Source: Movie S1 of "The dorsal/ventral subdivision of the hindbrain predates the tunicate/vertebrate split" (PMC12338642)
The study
The authors examine the hindbrain of the larva of the tunicate Ciona, using the published connectome, gene expression, drug treatment and calcium imaging, and compare it with the vertebrate hindbrain. One group of hindbrain neurons, the AMGs, receives input from four peripheral sensory neurons in the trunk epidermis, the posterior apical trunk epidermal neurons (pATENs).

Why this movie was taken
To test the larva's response to a touch at the pATENs. Three Ciona larvae, each about 1 mm long when fully developed, are shown side by side in three greyscale panels; each is touched at the pATENs with a fine probe. No fluorescent marker or drug treatment is mentioned. The white arrows are not explained; they probably mark the probe tip or the site of touch. The individual pATENs are not labelled. The movie is said to play in real time; no clock or scale bar is visible. A panel that is black probably means its clip has ended.

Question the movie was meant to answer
What, if anything, does a larva do when it is touched at the pATENs?

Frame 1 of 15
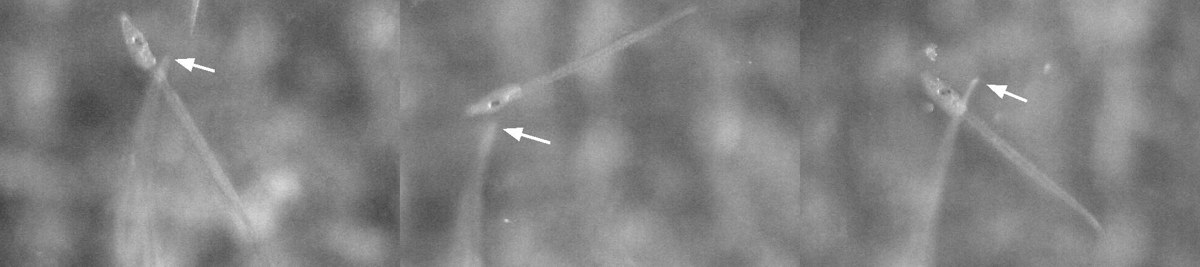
Each animal is a Ciona swimming larva: a compact trunk housing the brain and sense organs, and a long tail in which muscle bands flank a stiff notochord. The dark spots in the trunk are probably the pigment of the otolith and ocellus, the gravity and light organs of the brain vesicle. From other work, motor neurons in the motor ganglion, near the trunk-tail junction, drive the tail muscle; alternating left-right contractions produce swimming, and stronger one-sided ones produce flicks or turns. The pATENs lie in the posterior trunk epidermis and, according to the connectome, send their signals to the AMGs, which could pass them on to the motor circuitry. The probe tests whether stimulating this sensory site changes motor output, whether by starting swimming, bending the tail or suppressing movement.

For now all three larvae appear quiescent: their tails are extended and nearly straight, and the close-up shows a tail with no bend or motion blur, as expected when neither muscle band is contracting strongly. One frame cannot prove stillness. The probe overlaps the trunk-tail junction in two animals and lies just short of the trunk in the middle one, so contact may be imminent or already made; overlap alone does not prove touch.

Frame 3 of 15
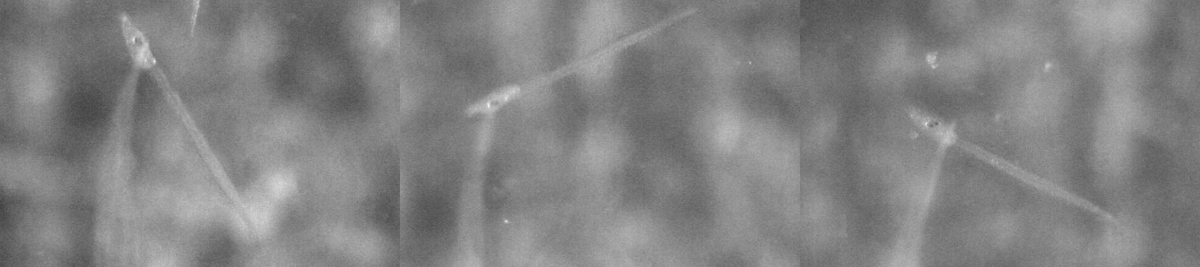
The larvae still show no clear motor response, although the probe now reaches the posterior trunk. In the left and middle animals, trunk and tail keep their positions while the probe tip shifts along the trunk, so no strong tail-muscle contraction has been triggered at these sampled moments.

The right larva does move, but probably not by its own effort: its trunk is displaced in the direction the probe is drawn back across the trunk-tail junction, and its body turns while the tail stays nearly straight. A swimming stroke or flick driven by the motor ganglion should instead curve the tail, so dragging by the probe fits better, with any slight bend at the junction explained by the same load.

Mechanical loading therefore need not evoke immediate movement. The pATENs may not yet have been activated enough, or their signal to the AMGs may not yet have engaged the motor circuit; these frames cannot distinguish the two, nor exclude active suppression of movement.

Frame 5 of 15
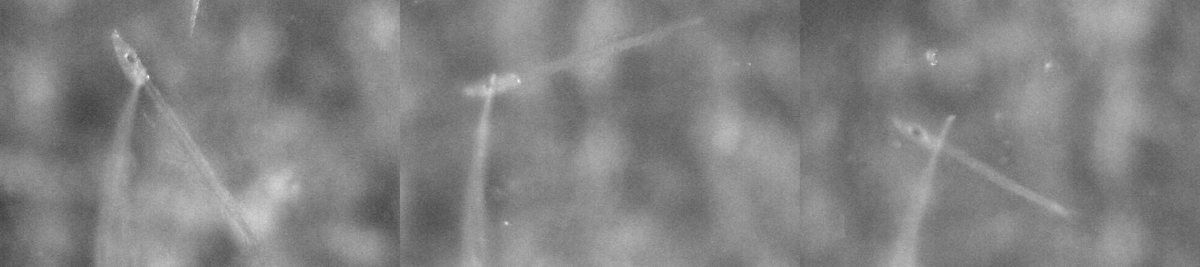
The three larvae remain without a clear swimming stroke or sideways tail flick as the probe is applied again, so their motor circuit has still not produced a visible lateral contraction of the tail muscle. In the middle animal, the body stays put while the probe is withdrawn or out of focus, then pivots once it lies across the trunk. Its tail meets the trunk at a slight angle but keeps its full length and does not curve, which suits a passive turn under the probe better than one-sided contraction.

The left larva shifts slightly with its tail straight, probably carried by the probe. The right larva is different: with the probe across its trunk-tail junction, its tail looks about a fifth shorter while its trunk keeps its length, and the far end of the tail brightens. The notochord resists lengthwise compression, and a tilt of the whole body should shorten the trunk too, so the distal tail is probably leaving the focal plane. This may be the start of an active bend in depth, although passive lifting of the tail by the probe cannot be excluded.

Most loading of the posterior trunk so far passes without a flick. That is compatible with pATEN input that suppresses movement, but equally with too weak a stimulus: animals that were already still cannot reveal inhibition.

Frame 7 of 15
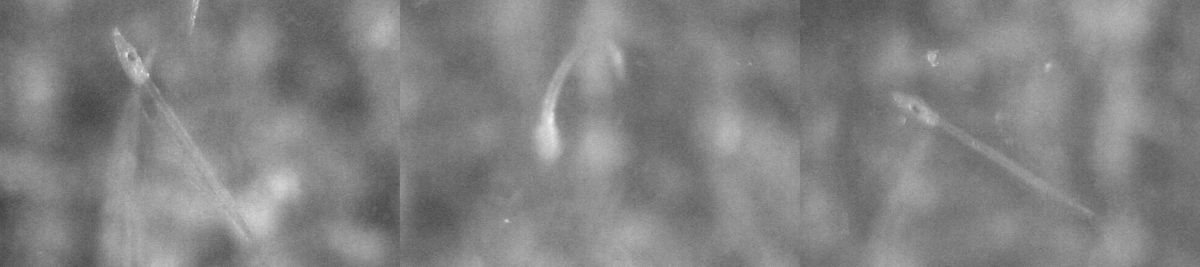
The middle and right larvae now bend the tail strongly, the first clear motor responses in this movie, and in both the bend is first seen while the probe still overlaps the body. The right larva throws its tail into a deep arc with a hooked tip. In the middle larva the trunk keeps its length while the visible body shrinks to little over half, ending in a bright knob, so the distal tail has bent steeply out of the focal plane. It then curves into a hook with its body reoriented and clear of the withdrawn probe. Drag near the trunk would hardly hook the far tail, so muscle bending against the notochord fits better.

Touch can therefore evoke movement, which weakens the earlier idea of pure suppression. Signals from the pATENs through the AMGs are a plausible route, but six of the seven AMGs express an inhibitory transmitter marker and only one a cholinergic one (PMC11419600), so the drive might pass through the cholinergic cell, through disinhibition, or around the AMGs. Other epidermal sensory neurons may also have been touched.

The right larva is then straight and nearly back in its earlier place and orientation. It repeats no earlier view, so relaxation of the muscle and recoil of the notochord are likelier than a restarted clip, and the lack of net travel suits a brief flick more than a swimming bout. The left larva remains still as its probe shifts, so the response is not yet seen in all three.

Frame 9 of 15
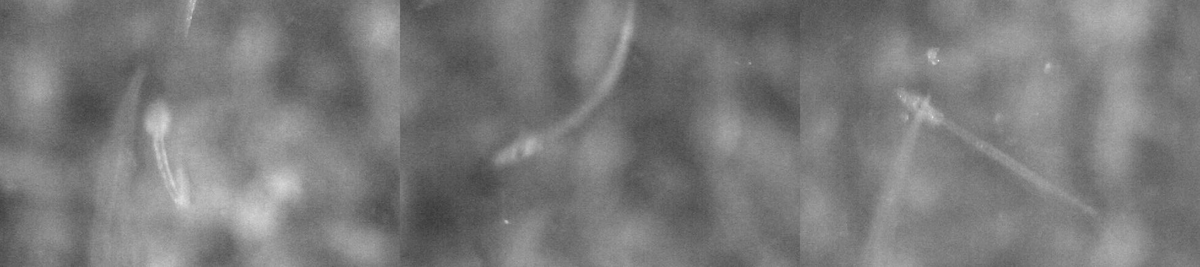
All three larvae have now bent the tail strongly at least once, as the left animal joins in. When the probe presses its trunk-tail junction, the trunk shifts while the tail stays nearly straight, probably passive loading. The larva then lies clear of the probe, about a quarter of a body length away, its trunk seen nearly end-on and its tail curved and folded back on itself. Tilt exaggerates the fold, but drag cannot easily explain it or the move away from the probe, so tail-muscle contraction is the better reading.

The middle larva keeps moving with the probe withdrawn well short of it: its tail holds a deep bend to one side, then curves the opposite way as the body reorients. This suggests alternating left-right motor output, as in swimming, outlasting contact, although a body roll could also reverse the apparent side. Touch may therefore trigger a motor program rather than one reflex twitch; the pATEN-AMG route remains plausible but untested here.

The right larva stays straight under renewed contact, so touch does not evoke a bend at every moment.

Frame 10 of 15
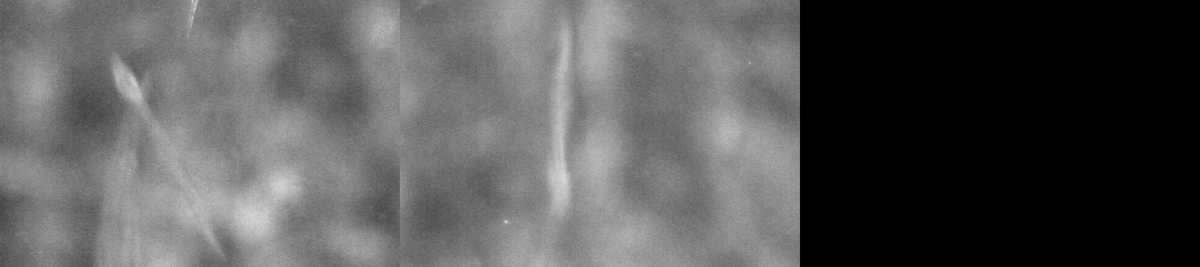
The left larva has released its strong bend: the tail, folded back a moment ago, is now long and straight, with the probe again at the trunk-tail junction. The contracted muscle band has probably relaxed, letting the stiff notochord straighten the tail, although the tail could also be passing through the midline of a stroke. The larva lies less than a tenth of a body length from where it was just before the bend, pointing almost the same way, so the movement produced little net travel, as a flick would. Return by the probe remains possible. Its pigment spots are now hidden, so the body has probably rolled.

The middle larva has moved from its deep curve to a nearly straight tail with a shallow double bend, and its body has reoriented again. Opposite curvatures along one tail fit a weak travelling wave, supporting swimming that outlasts the first contact, though a fading stroke or passive recoil is possible. The front of its trunk now meets the out-of-focus probe tip, so a fresh touch, away from the pATEN site, may have occurred.

The right larva's clip has probably ended, so it gives no further evidence. Whether pATENs drove these movements remains untested.

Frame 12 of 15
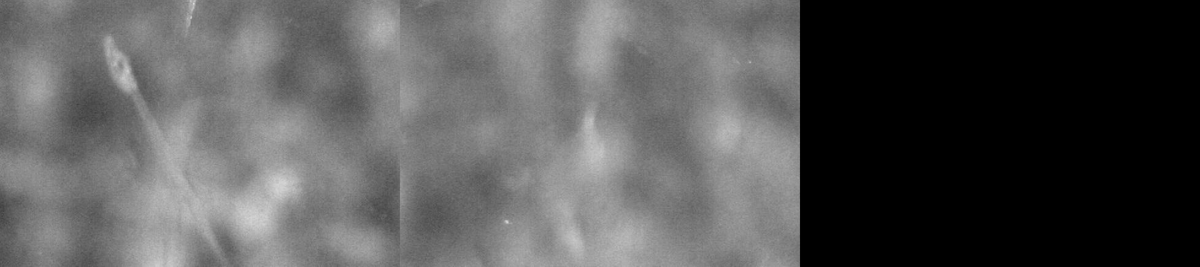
The middle larva is still driving its tail muscle. From nearly straight, its body curls into a tight loop with the probe tip only a short distance away, then appears as a blurred form, with no probe visible, in which two clearer parts are joined by a faint stretch into a double bend. A renewed deep bend argues against my earlier alternatives of a fading stroke or passive recoil: motor output has continued or restarted. Because the front of the trunk had just met the probe, a second stimulus cannot be excluded. Opposite curvatures along the body fit a swimming wave. In Ciona, muscle on one side of the tail is activated almost simultaneously, and the wave arises as that force acts through the notochord and water (PMC2822779). The blur probably means that the animal is also pitching or rolling out of the focal plane. Samples this sparse cannot separate sustained swimming from repeated flicks.

The left larva stays nearly straight while the probe shifts from beside its posterior trunk to overlap the tail. Its trunk moves and turns slightly, and dark, probably pigmented spots become clearer, suggesting a passive roll or a focus change rather than a stroke. Touch therefore still does not evoke a bend every time, whether because contact was weak, the probe missed the pATENs, or the motor circuit was less responsive.

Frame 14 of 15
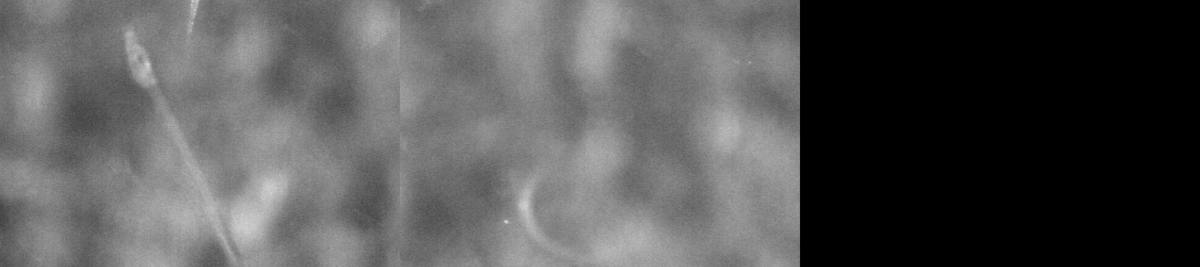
The middle larva is again contracting its tail muscle to one side. From the blurred, foreshortened form it has come back partly into focus, moved, and bent into an open C, still with no visible probe. The bend then persists with only a small shift in position. A held one-sided contraction or slow flicks could do this. Yet swimming larvae beat at roughly 12 strokes per second on each side (PMC2822779), so sparse sampling could also catch the same stroke phase twice, and the repeated C does not rule out swimming.

The left larva shows no strong bend: its trunk shifts by less than a tenth of a body length, then stays almost put, and its tail remains close to straight. Its probe has gone from view. At the same time large curved bands sweep past the tail and the whole background is distorted, still so after the bands have gone. This fits ripples at the water surface, probably from lifting the probe out, better than a passing animal, and it could make the tail look gently curved. Water movement may have nudged this larva. Neither animal's movement here can be tied to a new pATEN touch.

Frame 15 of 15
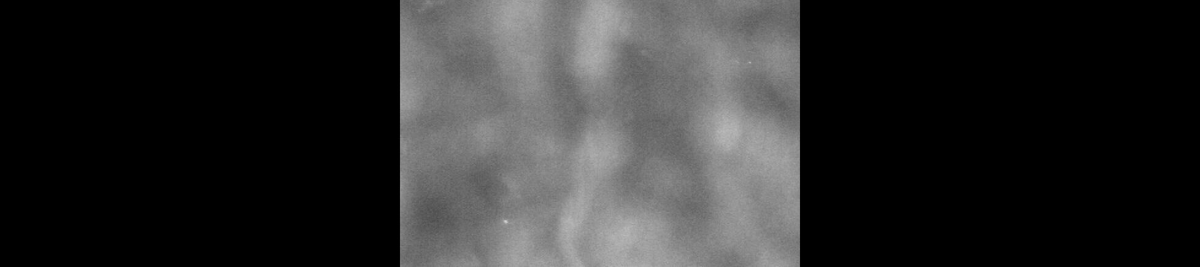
The middle larva has opened its C-shaped bend and is still moving with no probe visible on it: the part in view, about a third of the body, is displaced by about a fifth of a body length and now curves only shallowly, to the same side as before. The rest is out of view or too blurred to follow. The contracted muscle band may have relaxed, the notochord may be recoiling, or the tail may be between strokes. An apparent opposite curve higher up belongs to the mottled background, so this view gives no evidence of a swimming wave and leaves a held flick and a slow stroke equally open.

The left larva's clip has apparently ended, so its final state is unknown. Overall, all three larvae bent the tail strongly during or just after probing near the posterior trunk, and one stayed active long after that first contact, which fits touch starting a swimming program. Some contacts evoked nothing, and without untouched controls spontaneous swimming remains possible. A pATEN-to-AMG-to-motor neuron route is plausible from the connectome, but this movie shows only behaviour.

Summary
In Ciona larvae, motor neurons drive tail muscle bands that bend the tail against a stiff notochord. By connectome, the pATENs, thought to be touch-sensitive, contact the AMGs and could reach the motor neurons through them. Times are frame numbers, as no clock is visible.

In frames 1–5 all three larvae kept nearly straight tails while the probe approached or crossed the posterior trunk. Displacements, especially of the right larva, looked like passive dragging, though its tail alone shortened by about a fifth in frame 5, perhaps the start of a bend in depth. In frame 6 the middle and right larvae bent strongly, both with the probe still over the body. By frame 9 the left larva had moved off the probe and folded its tail, though tilt exaggerates the fold. The left and right larvae were soon straight again and nearly back in place (frames 10 and 7), as after flicks. The right larva stayed straight under renewed contact before its clip ended.

The middle larva left the probe by frame 7 and remained active to frame 15, reversing its bend, looping and holding a C-bend, which suggests a motor program outlasting the touch. Its trunk front met the probe again around frame 10, so only frames 7–9 clearly follow the first contact alone. The left larva showed no further strong bend. The disturbance around it in frames 13–14 was probably a ripple as the probe was lifted out.

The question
The movie answers partly. Larvae touched near the pATENs can bend the tail strongly and, in one case, keep moving afterwards, probably by swimming. The evidence is the change from straight tails in frames 1–5 to strong bends in frames 6–9, seen in all three animals, and the middle larva's activity after it left the probe. The middle and right larvae, both bending with the probe at the body, link contact and movement best.

The response is not invariable: several contacts evoked no visible bend. Sparse frames do not fix latency or firmly separate flicks from swimming. Without untouched or off-target controls, spontaneous swimming and other epidermal sensory neurons remain possible, and nothing here shows pATEN or AMG activity. In other work, pATENs are glutamatergic, the AMGs lack detectable glutamate receptors but are predicted to share electrical synapses with peripheral sensory neurons, and six of the seven AMGs are inhibitory (PMC11419600), so the path from touch to muscle is not obvious.

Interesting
1. Early contacts failed before strong bends appeared, and later ones failed again. The circuit may need a threshold force, sum repeated inputs, habituate, or depend on arousal; the probe may also have missed the pATENs. Confidence is low to moderate. Calibrated single and repeated touches, with calcium imaging of pATENs and AMGs, would separate these.

2. The middle larva's movement outlasted its first contact, whereas the other two soon straightened with little net travel. A brief input may switch on a self-sustaining swim rhythm in some animals and only a flick in others. I am moderately confident that activity persisted, but not that touch caused it, and a second contact may have prolonged it. Bout lengths after single touches, sham approach and pATEN ablation would test this.

3. The responses included very deep bends, and the middle larva held or repeated a C-shape in frames 13–14. An initial one-sided flick might reorient the animal before swimming, as C-starts do in fish, or these may be slow flicks. Confidence is low, since tilt distorts shape. High-speed imaging from two angles, with touches to the left and right, would show whether bend direction depends on touch side.

